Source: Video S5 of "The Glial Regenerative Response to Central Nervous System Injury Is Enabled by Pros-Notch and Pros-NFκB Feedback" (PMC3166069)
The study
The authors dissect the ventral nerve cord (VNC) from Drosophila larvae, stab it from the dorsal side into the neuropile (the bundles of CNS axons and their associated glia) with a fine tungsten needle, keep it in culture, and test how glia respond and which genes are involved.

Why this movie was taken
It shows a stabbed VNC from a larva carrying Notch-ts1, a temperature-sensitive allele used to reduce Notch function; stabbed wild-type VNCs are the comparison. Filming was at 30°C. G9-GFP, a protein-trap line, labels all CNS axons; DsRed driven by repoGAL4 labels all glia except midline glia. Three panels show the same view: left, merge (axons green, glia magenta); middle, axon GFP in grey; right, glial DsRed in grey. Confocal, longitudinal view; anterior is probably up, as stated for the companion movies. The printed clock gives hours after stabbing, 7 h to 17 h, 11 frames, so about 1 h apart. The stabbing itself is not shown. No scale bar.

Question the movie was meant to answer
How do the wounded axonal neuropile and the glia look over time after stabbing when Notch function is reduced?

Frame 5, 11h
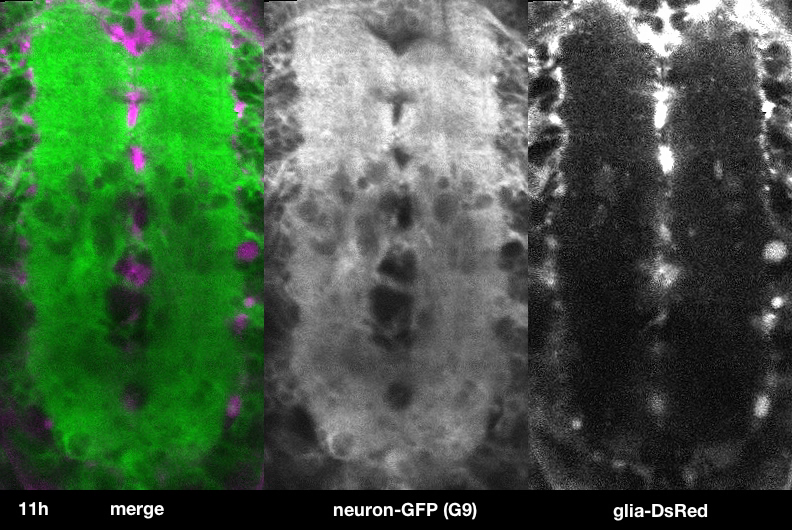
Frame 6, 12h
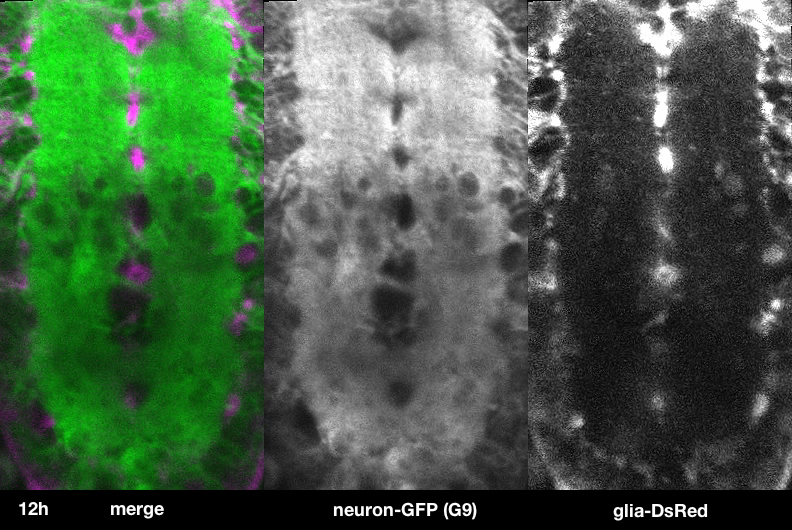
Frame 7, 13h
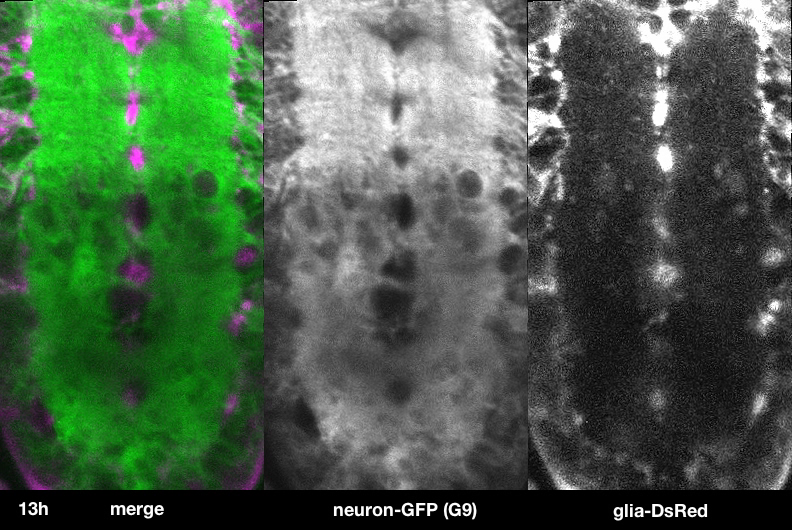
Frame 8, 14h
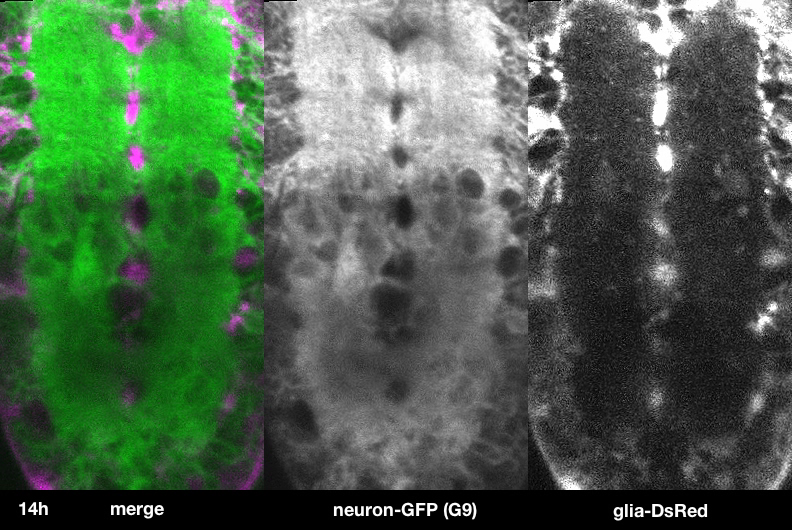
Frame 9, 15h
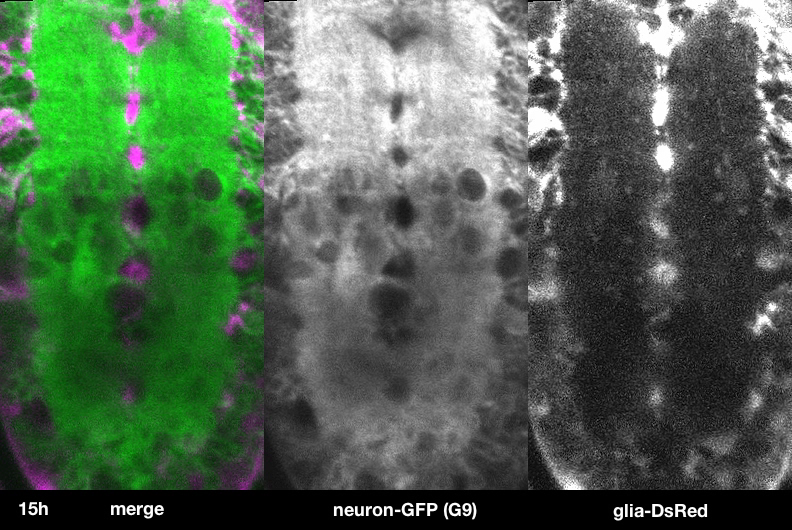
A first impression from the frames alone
Glial DsRed inside the growing disc fades as the disc enlarges, as if one labelled cell were swelling and diluting its contents. Seen: a compact rounded DsRed patch at 11-13 h coincides with the axon-free disc. As the disc enlarges through 17 h, DsRed becomes broader, fainter and diffuse, without forming a bright rim. A vacuole wrapped by glia should show a ring with a dark centre. Established: freely diffusing cytosolic fluorescent protein dilutes when a cell swells. Inference: some so-called vacuoles may be oedematous glia, so failed repair could include glial swelling and not only failed engulfment.

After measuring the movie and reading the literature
A fading glial signal fills one growing hole
In one injured fly larval nerve cord with reduced Notch function, a single growing hole among the nerve fibres is filled edge to edge with a glial dye that dims as the hole widens, but this film cannot tell whether a glial cell is swelling there or glia are spreading across an empty space.

The tests that would settle this came out against it or cannot be run. If a swelling cell thinned a fixed amount of dye, brightness should fall as the cube of the radius in a thin section, or the square in a summed projection. It fell with an exponent of -1.2 as displayed, or -1.6 after correction for display drift, shallower than either. No z-stack, membrane label or death marker is available. I therefore do not commit to swelling.

After a stab, the axon bundle of a fly larval nerve cord develops round axon-free holes, which the authors call vacuoles and think glia engulf. The first reader picked one hole in a Notch-ts1 cord whose glial dye seemed to thin as the hole grew.

That observation is real, in 1 of 10 lateral holes tracked. Fitted separately, hole and glial patch share a centre and edge, growing together from about 10 to 16 pixels in radius between 12 and 17 h, while red falls from 42 to 25 grey levels. Reference glia do not dim on the same display. A uniform disc fits better than a ring, a thin shell or a central cap, except for a near tie with a filled ball at 17 h. Drift is small, and an object merely coming into focus should gain red.

Its cause is open. A swelling cell explains the filled, rimless disc; the shallow exponent would then need continued dye synthesis, which is untested. A thin glial sheet spreading over an empty hole, close to the authors' own view, explains it about as well. Holes can also grow with no red in them, and two small red spots beside the disc fade with no swelling. Several nearby holes carry some red: 4 of 12 at 13 h and 2 of 11 at 17 h, counting this one.

It does not repeat. In wild-type Video S2 one filled hole brightens at constant size, another loses an off-centre patch and a third is dark; the large holes in S1 and S6 are dark. S7 was not tracked. No second Notch-ts1 movie exists, so nothing here links the event to Notch.

The paper reports glia-filled holes, shows one healing, and reports glial necrosis. Figure 10C shows this experiment without its glial channel alone and does not mention the disc. Mouse astrocytes are known to swell and lyse in ischaemia, and fly peripheral glia can swell. What is left as new is one hole whose glial filling grows and dims with it. A z-stack with membrane-labelled single glia would decide between a swelling cell and a spreading sheet.

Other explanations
1. Glia entering, or a thin glial sheet spreading across, an extracellular vacuole (the authors' reading), about 40%. For: Figures 2E and 3F,G show glia around vacuoles, Figure 10F shows a hole filled by glia and then healing; a spreading flat sheet predicts a uniform disc and r^-2, nearer the measured exponent than r^-3; the source paper finds filled holes common. Against: no rim and a projected thin shell fits worse than a uniform disc at every hour; red is present as soon as the hole appears at 11 h. 2. Dying glial cell, leakage or phagosome, about 13%. For: necrotic and caspase-positive glia reported; neighbouring spots fade. Against: area-integrated red does not fall (4227 at 12 h, 4793 at 17 h, range up to 6219). Necrotic swelling would overlap with the swelling reading. 3. Depth change, projection or display, about 10%. For: gain drifts, no z-stack. Against: hole contrast rises (-60 to -92) while red falls; reference glia do not dim. 4. Bleed-through or a clear window: unlikely as a general cause, since 8 of 12 lateral holes at 13 h and 9 of 11 at 17 h do not exceed 10 levels and 3 s.e..

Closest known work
Nearest: PMC3166069 (source, opened): glia-filled and glia-wrapped holes, glial necrosis. Left as new: one hole in which a rimless glial signal shares the edge of the hole and dims as it grows. PMC3008710 (passages opened): GFP-labelled mouse astrocytes swell over 6-fold in soma area within 3 h of ischaemia and later lyse with fluorescence loss; different animal and injury; no dilution measurement seen in the passages read. PMC7946421 (passages opened): intracellular glial swelling versus extracellular oedema in fly peripheral nerve; no CNS wound. PMC5004445 (passages opened): crush injury of the larval nerve cord, holes filled by glial processes and enlarged glial cytoplasm, read as activation. PMC8128074 (abstract only): NG2-glia hypertrophy after mouse stab wound. No paper found that describes holes in injured fly neuropile as swollen glia (8 searches, titles and abstracts only).

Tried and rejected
Against the reading: exponent shallower than dilution predicts; amplitude times r squared varies 4227-6219 and amplitude times r cubed rises from 42000 to 73000-97000; red levels off from 15 to 17 h; left-hand patch grows (12.8 to 14.4 px, 12-15 h) with flat amplitude 22-24, and its axon hole fit is unstable. Holes tracked in S5: A, B grow dark; C grows 12.9 to 15.6 px with weak red 5.5, 10.5, 8.6, 9.0, 4.1; D has weak red falling 9.9 to -0.6 but unstable radius; G grows 8.2 to 10.8 px with weak, not falling red (6-11); E is dark; I is dark except 10.7 at 16 h while shrinking; F, H weak or unstable. So dark or weakly red holes also grow. My earlier statement that other nearby holes contain essentially no red was too strong: 4 of 12 lateral holes at 13 h and 2 of 11 at 17 h, both counts including the disc and omitting border glia at (229,329), pass 10 levels and 3 s.e.. Video S2: one hole brightens 25, 38, 120 at radius 9.6-8.6 px, the opposite; one grows 12.6 to 13.7 px with an off-centre patch not dimming (38-45) and is dark by frame 10; another is dark (-31). S1 and S6 large holes dark (S6 uses alrmGAL4). S7 list includes border glia and is not used as a rate. First segmentation merged the disc with a neighbour and gave flat excess 12-14; the tracking fit hit its 18 px limit for the disc at 16-17 h, so a check radii are used. Noise-based gain estimate was unstable (3.7-4.8) and dropped.

